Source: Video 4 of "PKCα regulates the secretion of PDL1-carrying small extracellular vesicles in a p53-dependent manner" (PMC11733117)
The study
The authors use cultured human non-small-cell lung cancer cells and live fluorescence imaging to study how small extracellular vesicles, including those carrying PD-L1, are released. These vesicles form inside multivesicular bodies, which can fuse with the plasma membrane.

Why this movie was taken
It is one of a set of films comparing reporters for different vesicle proteins (PD-L1, CD63, CD81, CD9). Here the reporter is CD81 tagged with pHluorin, a pH-sensitive fluorescent protein that is dim in acidic compartments and bright at neutral pH; reporter at the cell surface also fluoresces. The cells are H1299 according to the text, although the video legend does not name them. No stimulus is stated for this movie. Single greyscale panel, live-cell fluorescence microscopy (60x or 100x objective) at room temperature. The printed clock, read as min:s, runs from 00:00 to 03:18 over 100 frames, so about 2 s apart; playback is stated as 12 times normal speed. No scale bar.

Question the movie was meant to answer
Does the CD81-pHluorin signal change locally over time, and if so where, how abruptly and for how long?

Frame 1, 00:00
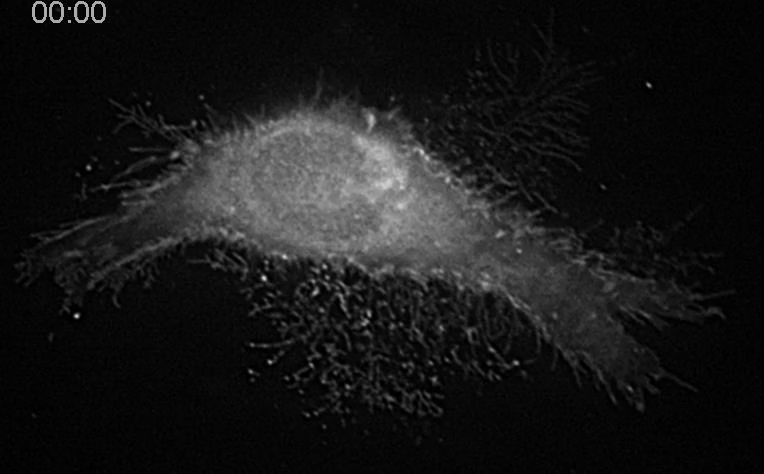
This lung cancer cell carries CD81, a four-pass membrane protein found at the cell surface and on the small vesicles that bud into multivesicular bodies. Those compartments are acidic, so pHluorin inside them should be quenched and most of the vesicle store hidden. If a multivesicular body fuses with the plasma membrane, its lumen meets neutral medium and the reporter should brighten within a frame or two at one spot. The signal would then fade as CD81 spreads through the membrane, vesicles drift away or the compartment re-acidifies, or persist if vesicles stay attached. The movie tests for such local, abrupt changes.

At the start the cell is spread and elongated, and surface CD81 already outlines its body, two extended ends and fine edge protrusions. Branched, beaded fibres fan out beyond both long sides; they are probably retraction fibres left as the edge withdrew, and tetraspanins are known to enrich in such fibres and in the migrasomes that form on them. The nucleus is a slightly dimmer oval, seen through membrane signal above and below it. The brighter patch beside it is probably reporter in the Golgi or nearby endosomes that are not fully acidic. Bright puncta exist, but one frame cannot separate fusion from stable membrane structures.

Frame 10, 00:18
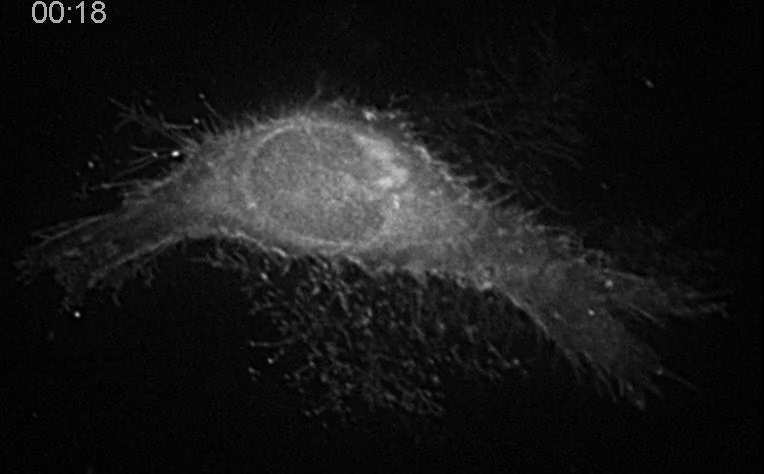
The cell shows no clear vesicle-release event yet. Its nucleus is now edged by a sharp rim while the substrate-bound fibres on both sides soften and dim together, mostly between 00:16 and 00:18, which means the focal plane rose rather than that the fibres lost CD81. The rim probably marks CD81 in the nuclear envelope and adjoining ER, where newly made protein sits at near-neutral pH and pHluorin stays bright; so some of the signal around the nucleus is biosynthetic, not only surface membrane.

Beside the nucleus, the bright patch persists, and a small element just below it changes from a spot to a short streak and then to a pair of spots over seconds, as a mobile endosome or Golgi-derived carrier might. A spot at the base of the fibres on the cell's left shoulder, and two in the right extension, stand out more at 00:18. These are candidates for fusion, but the first was already faintly present, and refocusing could explain all three.

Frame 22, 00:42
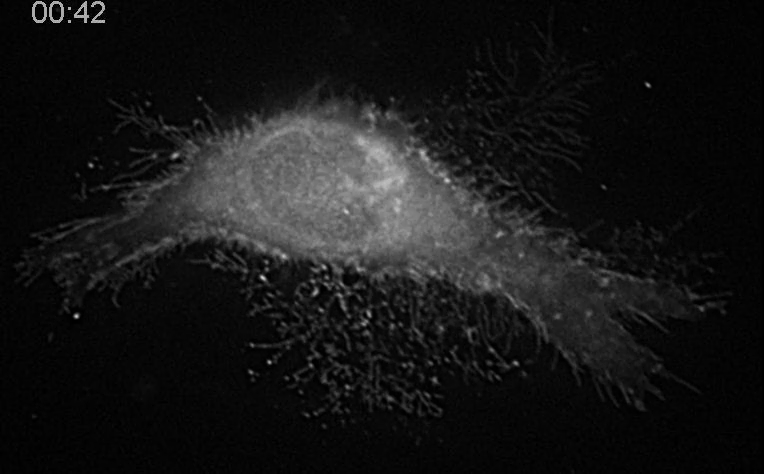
The cell now gives its first good candidate for a vesicle-release event. A CD81-pHluorin spot over the lower right part of the nucleus is absent through 00:32 and at full brightness by 00:34; it stays at the same place through 00:42 while dimming by about a tenth. Onset within one 2 s frame without travel is what fusion of an acidic multivesicular body with the plasma membrane would produce, probably on the ventral surface below the nucleus, or else the dorsal surface above it. The signal's survival for at least 8 s suggests that some CD81 stays clustered, perhaps on vesicles held at the fusion site. A non-acidic endosome entering the focal plane and stopping remains possible, but the fibres keep the same sharpness across the onset, and the site was dark when they were equally sharp at the start, so refocusing does not explain it.

The substrate-bound fibres had sharpened again between 00:22 and 00:26 with their branching intact, confirming that focus, not CD81 loss, had dimmed them. The left-shoulder and right-extension spots weakened with that refocus. One right-extension site brightens again from 00:32, but signal was already there, so it is more likely a fluctuating membrane cluster than fusion.

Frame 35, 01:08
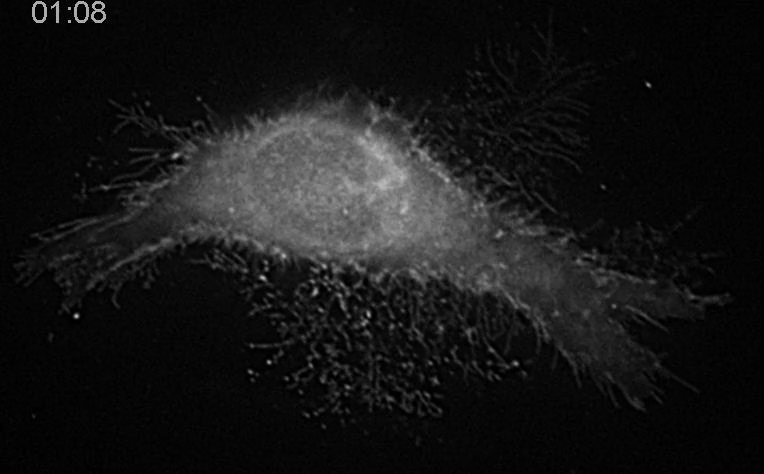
The cell now sends a CD81-bearing carrier on a long trip inside its right extension. The spot first stands out by 00:48 near the extension's root, just below a bright membrane cluster from which it may have detached. It runs toward the nucleus until 00:56, reverses by 01:00 and heads outward, reaching the base of the upper branch by 01:08. Its faster runs cover about 1 µm/s if the nucleus is 15-20 µm long. This reversing movement fits an endosome or secretory carrier on microtubules, pulled in turn by dynein and kinesin; endosomes are known to move in this bidirectional, stop-and-go way (PMC9845747). Because pHluorin shines while the carrier travels, its CD81 is probably in a near-neutral compartment, so this is transport, not fusion.

The first release candidate is still at its site, at about two-thirds of its starting brightness 34 s after it appeared. CD81 free in the membrane would be expected to disperse well before then, so most of this signal is probably held in place, on trapped vesicles or in a clustered patch. In HeLa cells, CD63-pHluorin fusion signals last 107 s on average, CD81-pHluorin signals are similarly prolonged, and a membrane protein delivered by ordinary exocytosis fades in about 2 s (PMC5839777).

A spot at the lower left margin of the nucleus is also distinct, but it was there from the first frame and disappeared only when focus lifted near 00:20, so it is not a new release event. Beside the nucleus, the mobile element keeps shifting between spot and streak.

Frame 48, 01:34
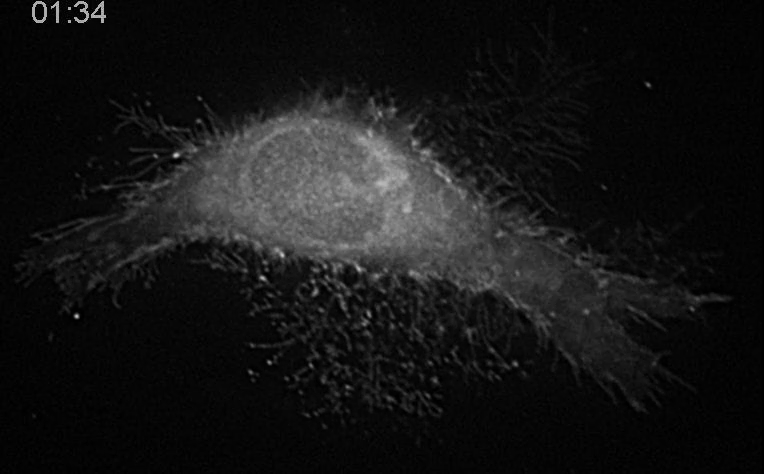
The cell carries its CD81-positive carrier most of the way along the right extension's upper branch. The spot advances from the base of the branch at 01:08 almost to its tip by 01:34, in steps separated by pauses, the clearest at 01:20-01:24. Net outward movement of about 0.3-0.4 µm/s, if the nucleus is 15-20 µm long, fits motor-driven transport along microtubules that stops and restarts. It may deliver membrane or receptors to the extension's end, though nothing here shows what it carries besides CD81.

The first release candidate fades in place. It falls to about half its starting brightness by 01:14 and about a third by 01:20, then levels off as a faint spot still detectable at 01:34. Fast early loss followed by a low plateau fits part of the released CD81 dispersing while a remainder stays attached, although re-acidification or bleaching would also dim pHluorin. The long-standing spot at the lower left nuclear margin breaks up into a weak smudge between about 01:12 and 01:20; it was not a fusion flash, and a clustered membrane patch or endosome leaving the focal plane would explain its loss.

The fibres soften gradually while the left-shoulder spot stands out, so the focal plane has probably risen a little and contributes to the dimming. Beside the nucleus, the mobile element is a streak at 01:12, then a compact spot that stays nearly in place, as a tethered endosome or Golgi-derived carrier might. No new stationary spot switches on.

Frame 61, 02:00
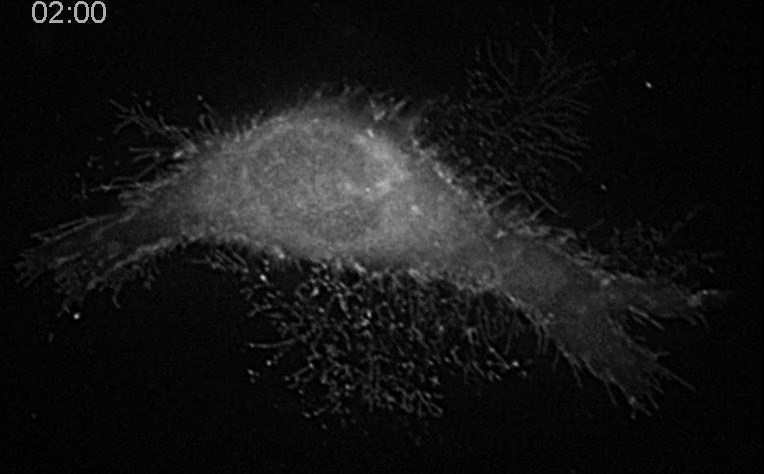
The cell now gives its second good candidate for a vesicle-release event. A small CD81-pHluorin spot at the lower edge of the bright patch beside the nucleus is absent through 01:56, present at 01:58 and unchanged in place at 02:00. One-frame onset without travel again fits an acidic multivesicular body opening at the plasma membrane. The spot is about half as bright as the first one was at onset, and it lies against a shifting Golgi-like patch, so a near-neutral element stopping in focus is harder to exclude. Focus alone is a poor explanation, because the fibres had been sharpening gradually since about 01:40 and barely change across the onset.

The first release site is still faintly lit at about a quarter of its starting brightness, almost 90 s after it appeared. Such slow loss favours CD81 held on attached vesicles or in a clustered patch.

The travelling carrier reaches the protrusion at the end of the right extension's upper branch by 01:42-01:44 and then stops there, keeping its signal. It does not flash and vanish, so arrival is shown but release is not; it may be held at the end of its track or have become part of the tip membrane.

The mobile element beside the nucleus persists and drifts slightly away from it, alternating between elongated and compact. At the upper edge, short protrusions splay into a V by 01:56, probably through actin-driven remodelling, which redistributes surface CD81 without exocytosis.

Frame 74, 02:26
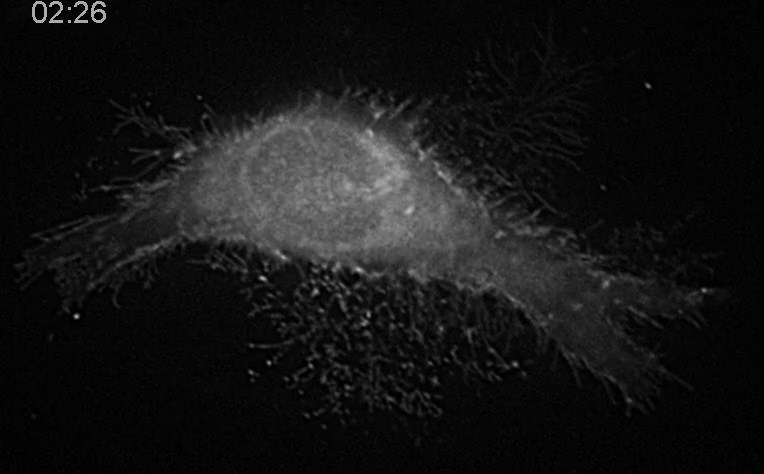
The cell holds the CD81 from its newer release candidate in place. The fine spot at the lower edge of the bright patch stays at its site from 02:00 to 02:26, at roughly three-quarters of its early brightness after the first several seconds. Free membrane protein would be expected to spread within seconds, so this plateau fits vesicles kept at the surface or clustered CD81; a stationary near-neutral endosome would also persist.

The first release site, by contrast, loses its last distinct signal between about 02:04 and 02:14, giving a total visible life of roughly 95 s. That lies close to the 107 s average of CD63-pHluorin fusion signals in HeLa cells, where CD81-pHluorin signals are similarly prolonged (PMC5839777).

Beside the nucleus, the mobile element looks diffuse from 02:04 to 02:12, becomes more compact by 02:18, drifts slightly back toward the nucleus, and is a bright, short, tilted streak by 02:26. Because it was present throughout and its summed signal stays roughly level, this is a change of shape and not the sudden unquenching expected of fusion; a tethered tubular endosome or Golgi-derived carrier fits.

The travelling carrier remains at the right extension's tip and is drawn back slightly with it. The fibres keep their arrangement, with no cell-wide rise in surface CD81, so any release in this cell is sparse.

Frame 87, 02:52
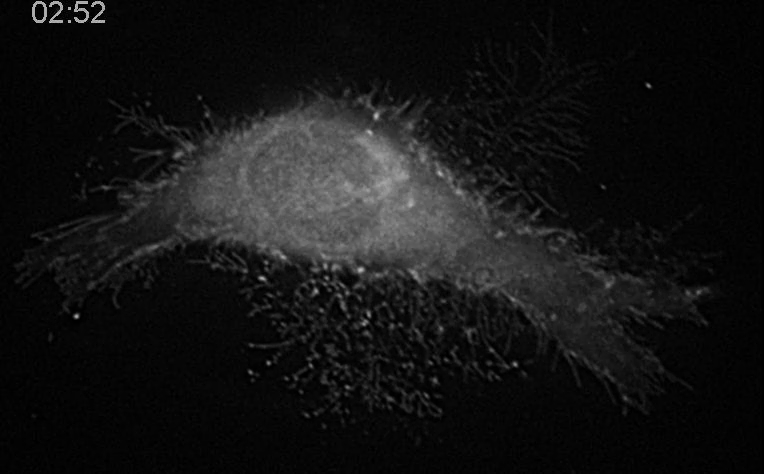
The cell shows no new release event, and its clearest change is a tubular element reshaping beside the nucleus. The mobile element stays near one place as a tilted streak, is longest at about 02:32, turns more upright by 02:40 with a faint tail, then draws down to a compact spot that is weakest near 02:50 and clearer again at 02:52. Its summed signal varies without a sustained fall, so shortening, turning end-on or slight movement in depth explains the dip better than acid quenching of pHluorin. Reorientation on a short leash still fits a tethered endosome or Golgi-derived carrier.

The fine spot at the lower edge of the bright patch is still lit at its original site, more than 50 s after it appeared, while the first release site stays dark. The two candidates therefore decay differently: the first bright and falling steadily, the second dimmer and nearly flat. Different numbers of retained vesicles could cause this, but so could the second being a stationary endosome.

Small CD81-lined rings persist at the root of the right extension. They may be young, near-neutral macropinosomes or folds of surface membrane; lasting rings do not resemble fusion flashes. The bright spot at the base of the splayed protrusions was already present, so it probably reflects overlapping or concentrated surface membrane. The carrier stays at the right extension's tip, which has begun to draw back.

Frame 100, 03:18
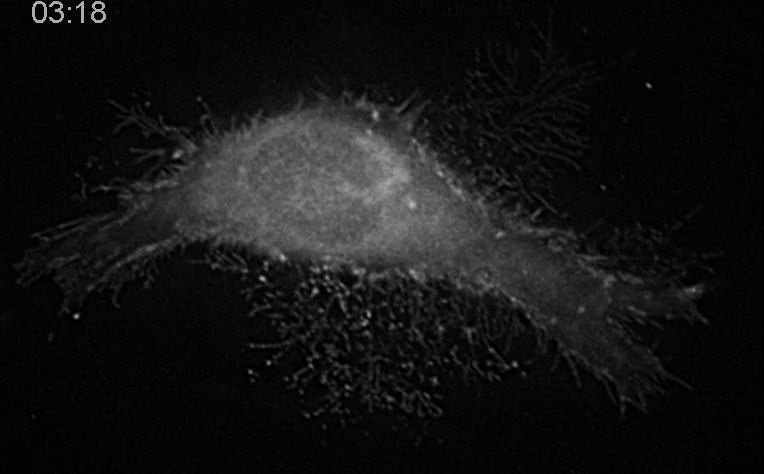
The cell ends the film without another convincing release event. The fine spot at the lower edge of the bright patch keeps most of its signal until about 03:12 and then dims to under half of its starting level by 03:18, so CD81 stayed at that site for about 80 s. The first release site remains dark.

The mobile element beside the nucleus is a distinct spot by 02:54-03:00, a short streak at 03:04-03:10 and a compact spot by 03:14-03:18, all close to the same place and without a lasting change in total signal. A tethered, near-neutral endosome or Golgi-derived carrier changing shape still fits.

The upper branch of the right extension continues to shorten, and the carrier lodged at its tip moves back with it while staying bright, which suggests that it is attached to, or part of, the retracting tip. Near the extension's root, a bright membrane cluster dims to about 03:00 and partly recovers, and the CD81-lined ring at the upper edge persists; both look like slow surface remodelling.

Over 198 s, CD81-pHluorin therefore gives two fusion candidates, each appearing in one 2 s frame and lasting more than a minute, against a stable fibre pool and CD81 carriers that move while bright. Without a pH or focal control, neither is proven exocytosis.

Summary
CD81 cycles between the cell surface, endosomes and the vesicles inside multivesicular bodies. In acidic compartments pHluorin should be quenched, so fusion with the plasma membrane should light up one spot abruptly. This cell keeps a CD81 pool on its surface, edge protrusions and branched fibres throughout, and two spots switch on in place. The first, over the lower right nucleus, is absent at 00:32 and full by 00:34; it halves by about 01:14, lingers faintly and is gone by about 02:04-02:14. The second, at the lower edge of the bright patch beside the nucleus, appears at 01:58 and stays until the last frames, dimming only after about 03:12. A separate CD81-positive carrier becomes visible at 00:48 in the right extension, runs toward the nucleus until 00:56, reverses, and reaches the extension's tip by 01:42-01:44, where it stays. Beside the nucleus, another element switches between spot and streak on a short leash, probably a near-neutral endosome or Golgi-derived carrier. Edge protrusions at the top of the cell splay by 01:56. Focus shifts, most strongly near 00:20, so several other brightness changes are not release.

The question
Yes for local change; exocytosis is not proven. Two sites brighten within one 2 s frame and do not travel, both over or beside the nucleus. The first decays over roughly 95 s, reaching half its starting brightness after about 40 s. The second starts about half as bright and stays nearly flat for about 75 s. Focus was steady across both onsets, and both fit multivesicular body fusion; the first is the stronger case, because the second lies against a moving Golgi-like patch. Other changing spots either move while bright, were present beforehand or brighten gradually. Single-frame flashes could still have been missed, and no pH or second-colour control is shown.

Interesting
First, the candidate sites keep CD81 in place for more than a minute, longer than free membrane diffusion should allow. In HeLa cells, CD63-pHluorin fusion signals last 107 s on average and CD81-pHluorin signals are similarly prolonged, perhaps because vesicles stay stuck to the surface (PMC5839777). Confidence is moderate for the first site, low to moderate for the second. TIRF imaging with brief external acid pulses and a second, pH-insensitive tag would separate surface signal from a near-neutral endosome.

Second, a bright carrier reverses and then travels outward, in 46 s, a distance slightly longer than the nucleus, about 0.4-0.5 µm/s if the nucleus is 15-20 µm long, before lodging at the extension's tip. The movement is clear; microtubule motors are the likely cause, and its identity and any release are unknown. Endosome markers, nocodazole and faster imaging at the tip would test this.

Third, branched, beaded CD81-positive fibres flank the cell and keep their layout for 198 s. They could be retraction fibres bearing migrasomes, where tetraspanins are enriched in other cells (PMC12203959), a vesicle route separate from multivesicular bodies. The fibres' stability is clear, but their identity is only probable. Filming a migrating cell beforehand, then staining for TSPAN4 and integrins or using electron microscopy, would test this.

